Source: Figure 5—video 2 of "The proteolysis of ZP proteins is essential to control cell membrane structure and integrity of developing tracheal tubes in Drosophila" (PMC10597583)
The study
The authors use genetics, live imaging and cell culture to ask how the ZP-domain proteins Piopio (Pio) and Dumpy (Dpy) and the protease Notopleural act at the apical cell membrane and in the extracellular matrix of tracheal tubes while these elongate in the embryo.

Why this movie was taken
It is a fluorescence recovery after photobleaching (FRAP) experiment in a live wild-type control embryo at stage 16, when the tubes elongate. Both proteins are tagged at their own genes: Dpy::eYFP (green) and mCherry::Pio (magenta). Panels, left to right: merge, Dpy::eYFP alone with the clock, mCherry::Pio alone. A segment of tracheal tube is shown; the white box marks the area bleached with a 405 nm laser for 20 s. The first frame (0 min) is before bleaching; later confocal images are 2 min apart, up to 56 min. Images were manually realigned to correct for embryo movement. The scale bar length is not stated for the movie (5 µm in the matching figure overviews).

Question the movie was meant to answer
After bleaching, does each protein's signal return in the boxed area, and if so, where and how soon?

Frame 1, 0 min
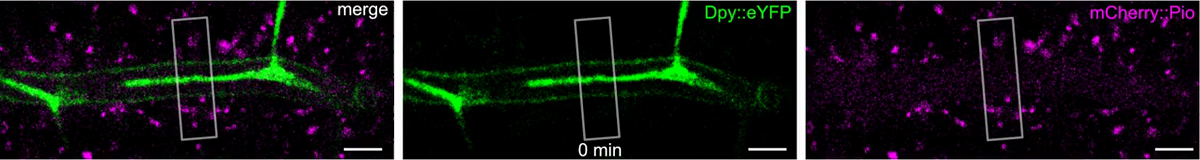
This is a stretch of tracheal tube, probably the dorsal trunk: a single-layered epithelium rolled around a lumen, with its apical membranes facing inward. At stage 16 these cells expand their apical surface and the tube lengthens while the lumen still holds a secreted matrix, before it is cleared and filled with air. Dumpy is a giant, membrane-anchored ZP-domain protein thought to form elastic, load-bearing fibres; Piopio is a smaller ZP-domain partner that may help link this matrix to the apical membrane.

Before bleaching, Dumpy occupies two places: a dense core running along the lumen, and two faint lines along the apical surfaces on either side. The core thickens into wedges where side branches join and continues into the upper branch, as expected of a connected cable; its gaps may simply lie out of focus. Piopio sits mostly in puncta in the tissue flanking the lumen, probably secretory or endocytic vesicles, with only a weak, diffuse signal within the tube. mCherry survives acidic compartments better than eYFP, so the puncta need not all be newly made protein.

The boxed region crosses core, apical surfaces and cells, so bleaching will test separately whether each pool is replenished by secretion or movement, or stays fixed.

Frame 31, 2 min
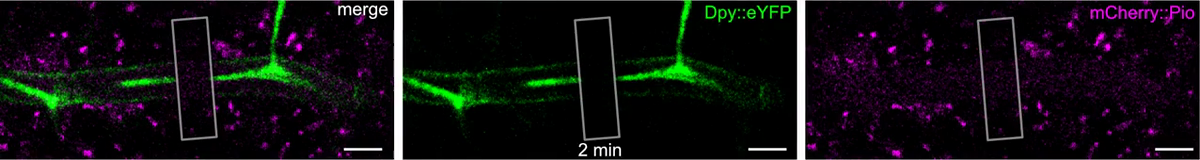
Bleaching has erased the Dumpy fluorescence in the box, and neither the luminal core nor the two apical lines return in the first image after the bleach (clock still 0 min) or at 2 min. The core ends abruptly at about the box edges, so labelled Dumpy is not diffusing in from the flanks on this timescale. That fits a giant protein held in a fibrous, cross-linked matrix. The bleached protein is presumably still in place: the flanking stumps stay aligned and do not recoil, so the cable was probably darkened rather than cut.

Piopio behaves as two pools. Puncta in the boxed cells drop to background and none has clearly reappeared. The diffuse Piopio in the boxed lumen, however, is already within about 10% of the adjoining lumen in that first image, when both proteins look dimmer across much of the field, and equals it at 2 min, at about three times the level of the bleached cytoplasm. Because the puncta in the same box were bleached, this probably reflects soluble Piopio mixing along the lumen within the bleach and imaging time, although incomplete bleaching cannot be excluded.

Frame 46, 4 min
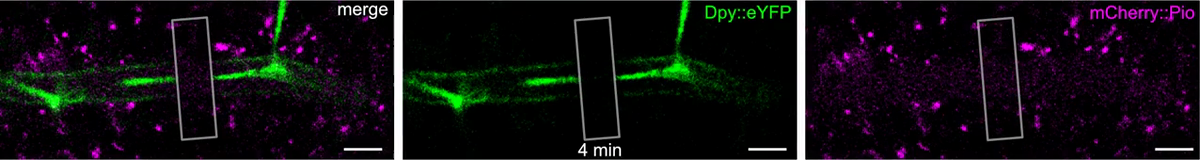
The matrix protein and its partner still behave differently. Dumpy in the boxed core and apical lines stays dark apart from isolated specks, and the flanking core still stops sharply at the bleach borders. Four minutes is thus too short for substantial exchange along the cable or for visible delivery of new Dumpy from the cells, as expected for a large protein built into a stable matrix. The dimmer core toward the other branch point, well away from the box, is probably a focus change rather than lost protein.

Piopio puncta outside the box have rearranged within 2 min: the row beneath the tube has largely gone, and a bright group now lies just beside the box. Such turnover fits mobile vesicles, though shifts in focal plane contribute. Inside the box no punctum has clearly returned, but the diffuse luminal Piopio again equals that of the neighbouring lumen, as it did at 2 min. A luminal pool that had already evened out, rather than one still slowly filling, explains this best; its source is not shown.

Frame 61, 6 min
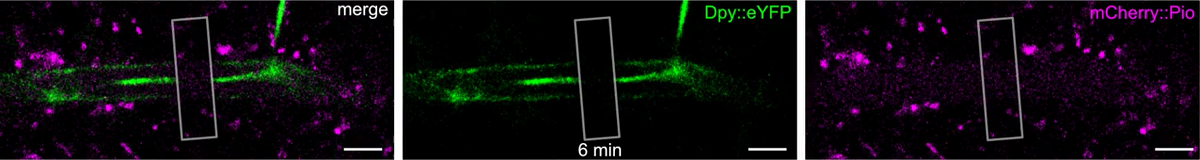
Dumpy in the boxed core and apical lines is still not replaced 6 min after bleaching, and the flanking core keeps its sharp ends. The matrix is therefore neither exchanging appreciably along its length nor visibly receiving new Dumpy from the cells beneath. Dumpy dims at both branch points while the apical lines stay visible. This probably reflects a shift in the optical section, since real breakdown of such a stable cable within 2 min would be surprising.

Piopio's weak haze continues through the boxed lumen at about the level on either side, bounded roughly by the apical surfaces and brighter than the bleached cells. It fills the lumen width and does not follow the bleached Dumpy core, so it is not Dumpy signal leaking through; a soluble or loosely bound pool fits. Boxed cells show only a weak speck below the lower apical surface. Outside, a loose Piopio network above the far branch point now looks like compact bright clumps, and puncta again line the tube's lower side, so their earlier loss was probably partly focus, not turnover.

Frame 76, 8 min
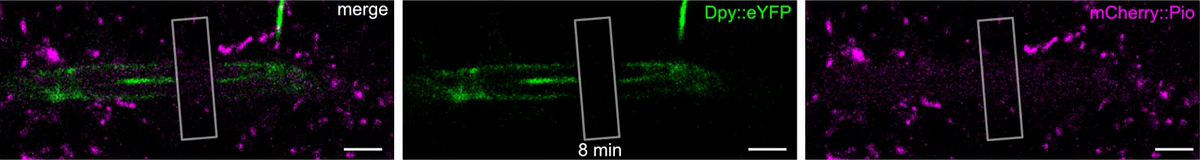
Eight minutes after bleaching, the two proteins still differ: Dumpy in the boxed core and apical lines has not been replaced, whereas Piopio's weak haze runs through the boxed lumen at about the level on either side. The haze has no dark gap or step at the bleach borders, as expected if Piopio is loosely held and evens out quickly along the lumen. Incomplete bleaching remains possible, and its source, neighbouring lumen or new secretion, is unresolved.

The flanking Dumpy core is dimmer and thinner, and the wedge at the near branch point has become diffuse, yet the side-branch cable stays bright. That argues against general photobleaching and favours the core slipping out of the optical section rather than matrix loss.

In the tissue above the tube, the Piopio clump beside the box is now part of a chain of puncta reaching toward the side branch. Vesicle movement or a new focal plane could explain this. No puncta have clearly returned to the bleached cells.

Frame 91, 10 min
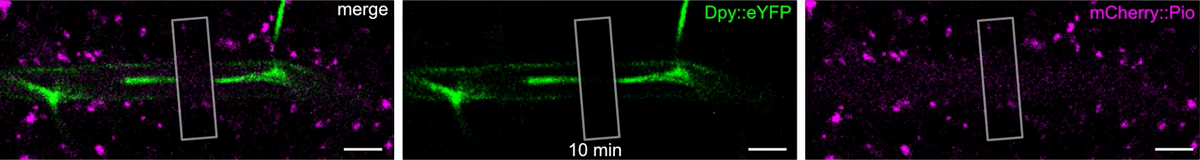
The Dumpy cable is intact, and its bleached stretch has still not been refilled at 10 min. Both branch-point wedges are sharp and bright again, the far one sending a short spur toward a lower side branch. Such a complete reappearance within 2 min fits the core returning to the optical section far better than matrix being rebuilt, supporting the earlier focus explanation. It also makes this a stronger test: the bright core runs right up to both borders of the box, yet core and apical lines inside stay dark, so poor focus cannot explain the missing recovery. Dumpy is therefore neither sliding in from the flanks nor being visibly added by the cells.

Piopio's weak haze still crosses the boxed lumen without a step. A faint Piopio spot lies near the lower apical surface, about where weaker specks lay at 6 and 8 min. It is still dimmer than the puncta these cells held before bleaching, so it is only a hint of return. Outside, the chain beside the side branch has separated into clumps, through vesicle movement or the same focal shift.

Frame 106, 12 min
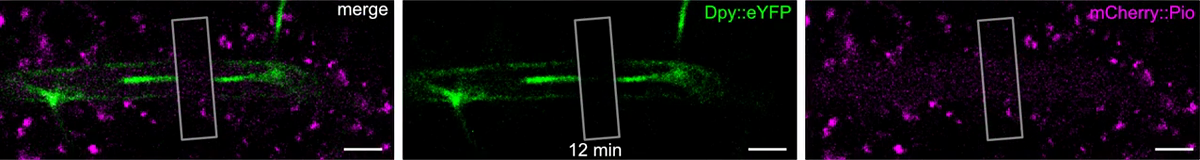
Piopio has now convincingly re-entered the bleached cells, while the Dumpy matrix remains largely unexchanged. Just beneath the lower apical surface, where faint specks were visible at 6 to 10 min, a bright punctum with a fainter one next to it now approaches the brightness of the puncta present there before bleaching. These are probably vesicles carrying unbleached Piopio; whether that protein is new or came from neighbouring cytoplasm is unknown, and focus may contribute. Their place near the apical membrane would suit secretion or endocytosis, but no release is seen, and the luminal haze crosses the box as before.

At 12 min the boxed core carries at most a dotted trace of Dumpy, about 4% of the flanking core, and the apical lines stay dark, although the core reaches both box borders and the flanking apical lines are in view. The wedge at the near branch point has become dimmer and grainier. It did this at 8 min and then recovered, so a change of optical section is again likelier than loss of matrix. Outside the box, Piopio puncta are hard to match with those of 2 min ago while the Dumpy framework has barely moved, which favours vesicle traffic.

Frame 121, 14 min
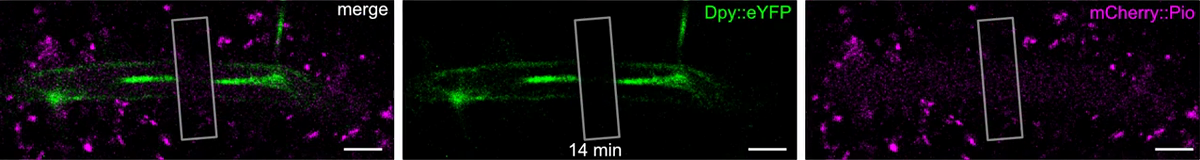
Fourteen minutes after bleaching, the Dumpy matrix is still not replaced in the boxed core or apical lines; only a dotted trace, about 3% of the flanking core, follows the core's old path. The core beside the near branch point is again bright and continuous up to the box border, and the wedge there has sharpened, while the far wedge has dimmed and its spur has faded. Opposite changes at the two branch points fit a tube tilting slightly through the optical section, not matrix being built at one end and lost at the other. With the core well in view at both borders, the nearly dark stretch remains good evidence that Dumpy neither slides along the cable nor is added locally in any quantity.

Piopio's faint luminal haze still crosses the box without a step. The bright punctum beneath the lower apical surface is gone after one time point, leaving only weak signal deeper in the cells. It may have moved, released its cargo or left focus; nothing here separates these. Outside the box, Piopio puncta are rearranged again, with more below the tube and a broader cluster above the far branch point, through traffic, the same tilt, or both.

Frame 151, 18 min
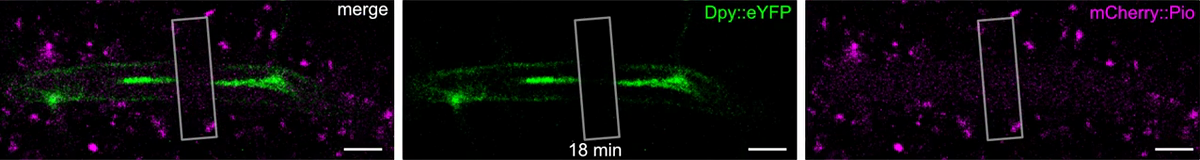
Piopio is back in the boxed cells as a brighter and deeper compartment than the short-lived one at 12 min, while the Dumpy matrix is still not replaced. A moderate spot visible at 16 min in the tissue below the tube gives way by 18 min to a brighter punctum at about the same level, just inside the box edge, and another touches the upper end of the box. These are probably vesicles carrying unbleached Piopio. They lie at the borders, so they may have moved in from neighbouring cytoplasm rather than carry newly made protein, and a focus shift could also reveal them. They sit away from the apical surface, so they do not show secretion into the lumen, where the weak haze is unchanged.

Dumpy forms no more than a thin dotted trace along the bleached core, clearest at 16 min and still only about 4% of the flanking core, and none in the apical lines. The trace is spread across the gap rather than advancing from its ends, so it gives no sign of cable sliding in. The near wedge turned diffuse at 16 min and is sharp again at 18 min, but the side-branch cable has nearly vanished, most likely because that branch has tilted out of the section.

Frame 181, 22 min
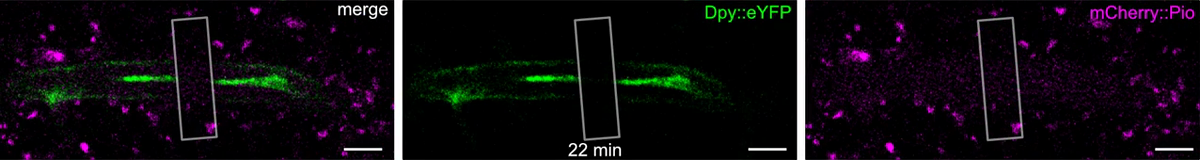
The boxed cells keep a Piopio punctum near the lower border, on the branch-point side, from 18 through 22 min. At 20 min it appears as two or three adjoining spots, and by 22 min as one more compact spot. Persistence over three time points makes noise unlikely and strengthens the case that unbleached Piopio has re-entered these cells, probably in vesicles. Its place at the edge still fits movement from neighbouring cytoplasm as well as new synthesis. The punctum at the upper end is gone by 20 min, so that one was transient or left focus.

Outside the box, a bright round Piopio body beside the side branch becomes elongated by 20 min and is no longer there at 22 min, consistent with trafficking, though focus may contribute. The luminal haze is unchanged.

The bleached Dumpy apical lines remain dark at 22 min and the core holds only its thin trace, about 3% of the flanks, with bright core still abutting both borders. Piopio-containing compartments are thus rearranging within minutes beside a matrix that barely exchanges.

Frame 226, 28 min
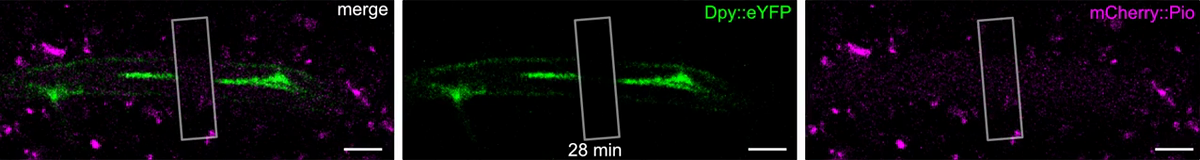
Piopio remains in the boxed cells without building up, and Dumpy is still not replaced at 28 min. The punctum at the lower border persists: it lies along the edge at 24 min, looks like two or three adjoining spots at 26 min, and is one small spot at 28 min. A vesicle cluster shifting shape or focus would explain this better than steady accumulation of new protein. The luminal Piopio haze is unchanged.

Outside the box, not every Piopio compartment moves quickly, which qualifies my earlier picture of rearrangement within minutes. A compact punctum just outside the apical surface near the closer branch point stays almost in place from 24 to 28 min, and a round body below the tube drifts only slightly. These may be longer-lived compartments, perhaps late endosomes or lysosomes, whereas other clumps change shape between time points.

Both Dumpy wedges are sharp at 28 min and the core reaches both bleach borders, so the dark apical lines and nearly dark core again indicate very little exchange rather than poor focus.

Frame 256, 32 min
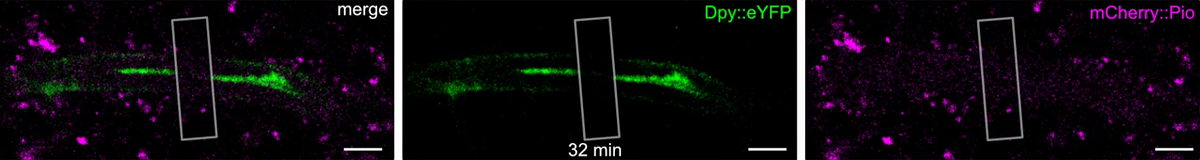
Piopio is still present in the bleached cells but is not accumulating there. The border cluster followed since 18 min is gone by 30 min, and at 32 min a different small punctum lies deeper in the box, just beneath the lower apical surface. Unbleached vesicles probably pass through these cells, though focus could swap one for another. Its place near the apical membrane would suit secretion or endocytosis, but no release is visible and the luminal haze is unchanged.

The Dumpy core and apical lines remain unreplaced at 32 min. At 30 min the far wedge runs into a long, thin fibre down the lower side branch, showing that the luminal matrix is continuous between main tube and branch. By 32 min this fibre has vanished and the wedge is diffuse, most likely through tilt, since the core beside the box is unaffected.

The large Piopio clump above that branch point spreads, then looks lumpy and compact, yet stays in place, perhaps a cluster of compartments.

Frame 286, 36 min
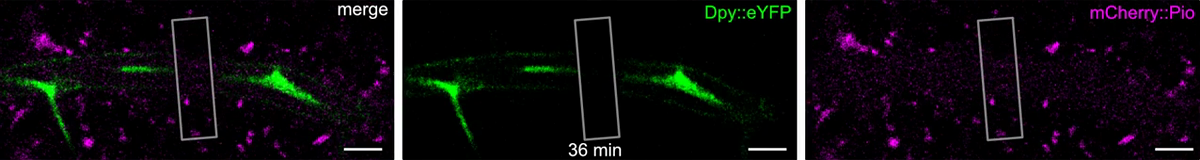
Piopio still comes and goes in the bleached cells without building up. The punctum beneath the lower apical surface is gone by 34 min, when only a faint patch lies at the lower end of the box. By 36 min a distinct punctum again sits just below that surface, but toward the opposite border, with a fainter spot deeper in the cells. Unbleached vesicles probably pass through, although focus contributes. The luminal haze is unchanged.

Dumpy remains unreplaced, but the 36 min test is weaker because the core on the near side fades before reaching the box. The near wedge has not shifted, so this is probably loss of focus rather than recoil. Meanwhile both wedges brighten and the fibre in the far lower branch, barely visible at 34 min, returns thick and continuous. Its return at the same place supports tilt over breakdown and rebuilding.

The round Piopio body below the tube stays nearly in place, as expected of a longer-lived compartment.

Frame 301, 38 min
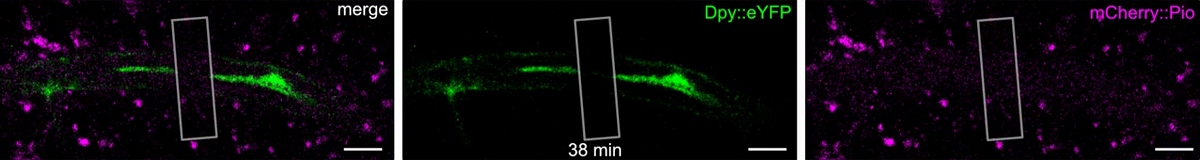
The near-side Dumpy core is again bright and continuous up to the bleach border, so its fading at 36 min was loss of focus rather than recoil or breakage. That restores the stronger test. With core abutting both borders, the boxed apical lines remain dark and the boxed core shows only a thin trace along its old path, about 4% of the flanking core and little changed since 12 to 16 min. At 38 min Dumpy thus shows very little exchange along the cable or local replacement, as expected of a matrix built from very stable fibres. The flanking apical lines have themselves faded, so the apical part of the test is weaker than it was early on.

Meanwhile the far wedge becomes diffuse and its lower-branch fibre shrinks to a faint dotted trail. These opposite changes at the two ends again fit a tilting tube.

The Piopio punctum beneath the lower apical surface dims to a faint spot at nearly the same place, and another spot now sits just outside the lower end of the box. They cannot be matched confidently, so this adds no evidence of accumulation or secretion. The luminal haze still crosses the box without a step. The round body below the tube stays nearly in place, while the clump above the far branch point looks more fragmented.

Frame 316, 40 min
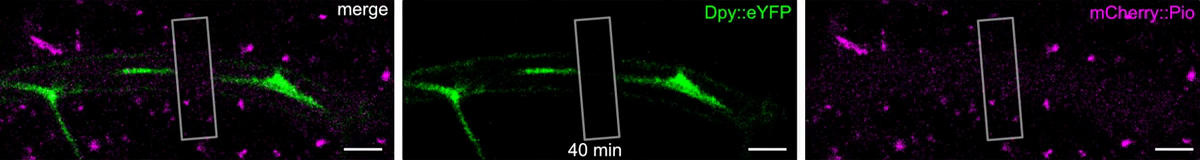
The Dumpy matrix is one connected structure through the far branch point, and its bleached stretch is still not replaced at 40 min. There, the luminal core of the main tube, the wedge and the lower-branch fibre are now sharp and continuous, where 2 min earlier there was a diffuse patch and a dotted trail. The fibre's return along the same path again favours tilt over rebuilding. The near-side core dims toward the box while its wedge stays bright, probably also through focus, so the test is weaker there. On the other side, bright core still ends at the bleach border.

A Piopio punctum beneath the lower apical surface is bright again, close to where one lay at 36 min and, faintly, at 38 min; a weaker one lies deeper in the boxed cells. The site may be held by one compartment drifting through focus or refilled by others, and this is not yet accumulation. The luminal haze is unchanged. Outside, the fragmented clump above the far branch point now looks like a compact rod, through regrouping or focus, while the punctum beside the closer branch point has barely moved.

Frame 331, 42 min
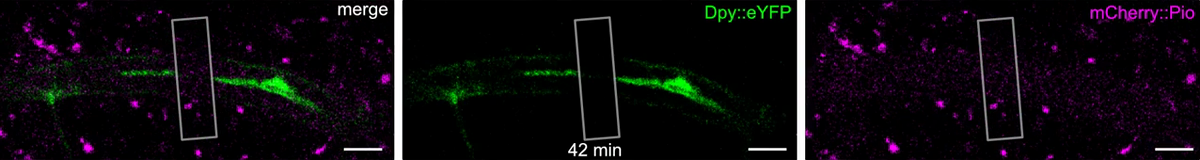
The Dumpy cable still shows no substantial replacement in its bleached stretch at 42 min, only the thin core trace, and the test is strong again: the near-side core, dim at 40 min, now runs bright and continuous up to the box, and core also reaches the opposite border. At the far branch point the core has dropped out, the wedge is a small grainy patch and the lower-branch fibre is almost gone. Opposite changes at the two ends within 2 min again fit tilt rather than breakdown. The grainy Dumpy around that wedge may be apical surface cut at a shallow angle.

In the boxed cells, a Piopio punctum beneath the lower apical surface stays at nearly the same place from 40 to 42 min and looks slightly brighter. It is therefore unlikely to be noise, but one lingering compartment shows neither accumulation nor secretion, and the luminal haze is unchanged. The rod above the far branch point is now separate clumps along the same line, supporting a cluster of compartments, although focus contributes.

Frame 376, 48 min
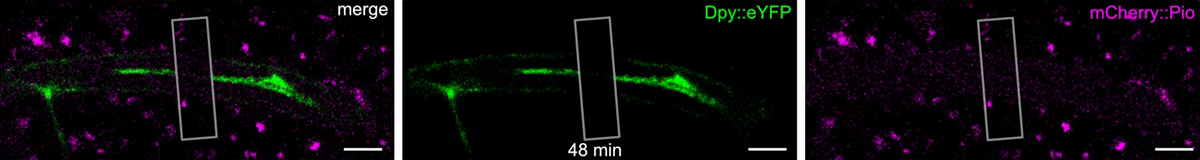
The bleached cells keep Piopio at one site for longer than before, while the Dumpy matrix is still not replaced at 48 min. The punctum beneath the lower apical surface, at a site already occupied at 36 min, is bright at 44 min, dimmer at 46 min when another spot appears deeper in the cells, and bright again at nearly the same place at 48 min. This could be one lingering compartment or successive vesicles passing a favoured site. Weak specks also appear in the boxed tissue above the tube at 44 min and stay through 48 min, where there had been almost none since bleaching. Unbleached Piopio is thus re-entering on both sides of the tube, but unevenly, and no release is visible; the luminal haze is unchanged.

Dumpy core meets both bleach borders throughout, yet the boxed apical lines stay dark and the core shows only a thin dotted trace, about 4% of the flanking core. The lower-branch fibre strengthens gradually from a dotted trail to a continuous strand along its old path, as expected if the tube tilts back into the section.

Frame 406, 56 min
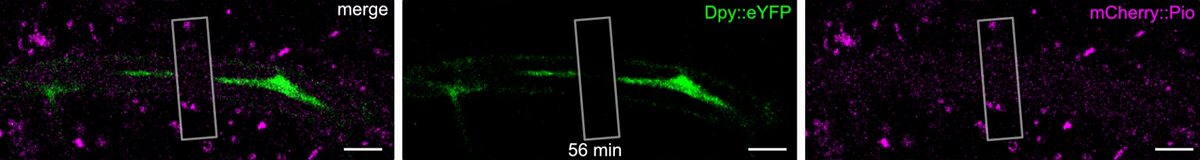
At 56 min, the end of the experiment, the Dumpy matrix remains almost unexchanged. The boxed apical lines are dark, and the core holds only a dotted trace, 3 to 5% of the flanking core and no stronger than half an hour ago, although bright core abuts both borders. Dumpy already deposited is probably held in stable fibres, with little new protein added during this window. The flanking apical lines have become faint, so their late test is weak. The far wedge and lower-branch fibre fade while the core beyond the near wedge brightens, again fitting tilt.

Piopio has returned to the bleached cells as small, changing puncta. The one beneath the lower apical surface is dimmer but still distinct at 50 min, when bright spots appear just inside the upper box edge; by 56 min a bright pair lies near the lower site, with others at the upper end. The boxed tissue now carries about as much Piopio as the tissue beside it, against a third just after bleaching. This suggests that trafficking survived bleaching, although puncta entering focus contribute. The luminal haze still crosses the box without a step, consistent with a mobile pool whose source remains unresolved.

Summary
Tracheal cells surround a lumen holding a secreted matrix. At 0 min, Dumpy occupies a dense luminal cable, thickened where branches join, and fainter lines along the apical surfaces. Piopio appears mostly as puncta in the flanking tissue, with a weak haze in the lumen.

Bleaching removed boxed Dumpy fluorescence, and through 56 min the apical lines stayed dark while the cable regained only a dotted trace, about 3–5% of the flanking core, reached by 12–16 min and not clearly rising afterwards. Unbleached cable repeatedly appeared up to both borders (10, 22, 38 and 56 min), so poor focus does not explain the gap. Dumpy is probably locked into stable fibres, with little local addition. Dimming and return at the branch points (8 and 10 min) mostly reflect tube tilt.

Piopio haze in the boxed lumen was already close to its surroundings in the first image after bleaching and equal by 2 min. Boxed cells lost their puncta, showed faint ones at 6–10 min and a convincing one at 12 min. A bright cluster lay at one border from 18 to 28 min, and a site beneath the lower apical surface was occupied from 36 to 56 min. At 56 min the boxed tissue carried about as much Piopio as its neighbours, but this level had swung widely.

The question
The movie answers clearly for Dumpy and partly for Piopio. Dumpy shows no substantial return to the luminal cable and none detectable in the apical lines within 56 min; 10, 22, 38 and 56 min show this best for the cable.

Luminal Piopio has no step at the box borders from the first post-bleach image (still labelled 0 min) onward, while puncta in the same box are erased. This fits a mobile pool that mixes during the 20 s bleach and the delay before imaging, faster than this movie can follow; incomplete bleaching is less likely but not excluded. The haze fills the lumen rather than following the Dumpy core. In the matching Np-mutant movie the lumen holds almost no haze, although display settings may differ, so here it is probably real luminal protein. Piopio puncta return to the boxed cells by 12 min and recur to 56 min. The frames cannot separate new secretion from diffusion or vesicle movement from neighbouring areas.

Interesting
1. The bleached Dumpy gap still ends at the box borders after 56 min although tubes elongate at this stage. The two branch points move apart by only about 3%, so matching stretch of the gap would be too small to see here. Confidence is low that the matrix resists stretch, since frames were realigned. Bleaching several bars over a longer window and tracking their spacing alongside an apical membrane marker would test this.

2. Apical Dumpy recovers no better than the luminal cable. These lines may be the peripheral matrix shell described around the core at stage 16 (PMC6331135), rather than protein mobile in the membrane. Absence of early recovery is fairly certain. Late absence is weaker, because the flanking lines fade to about a quarter of their 2 min level while the core keeps about 60%; imaging bleaching and display cutoff could cause part of that. Apical-only bleaching, with and without Piopio or secretion blocked, would test it.

3. Some Piopio compartments stay nearly in place (round body below the tube, 10–42 min) while others change every 2 min. They may be lysosomes and transport vesicles, or some may belong to neighbouring tissues. Confidence is moderate for differing persistence, low for identity. Rab7, Lamp1 and tracheal membrane markers, with faster z-stacks, would help.

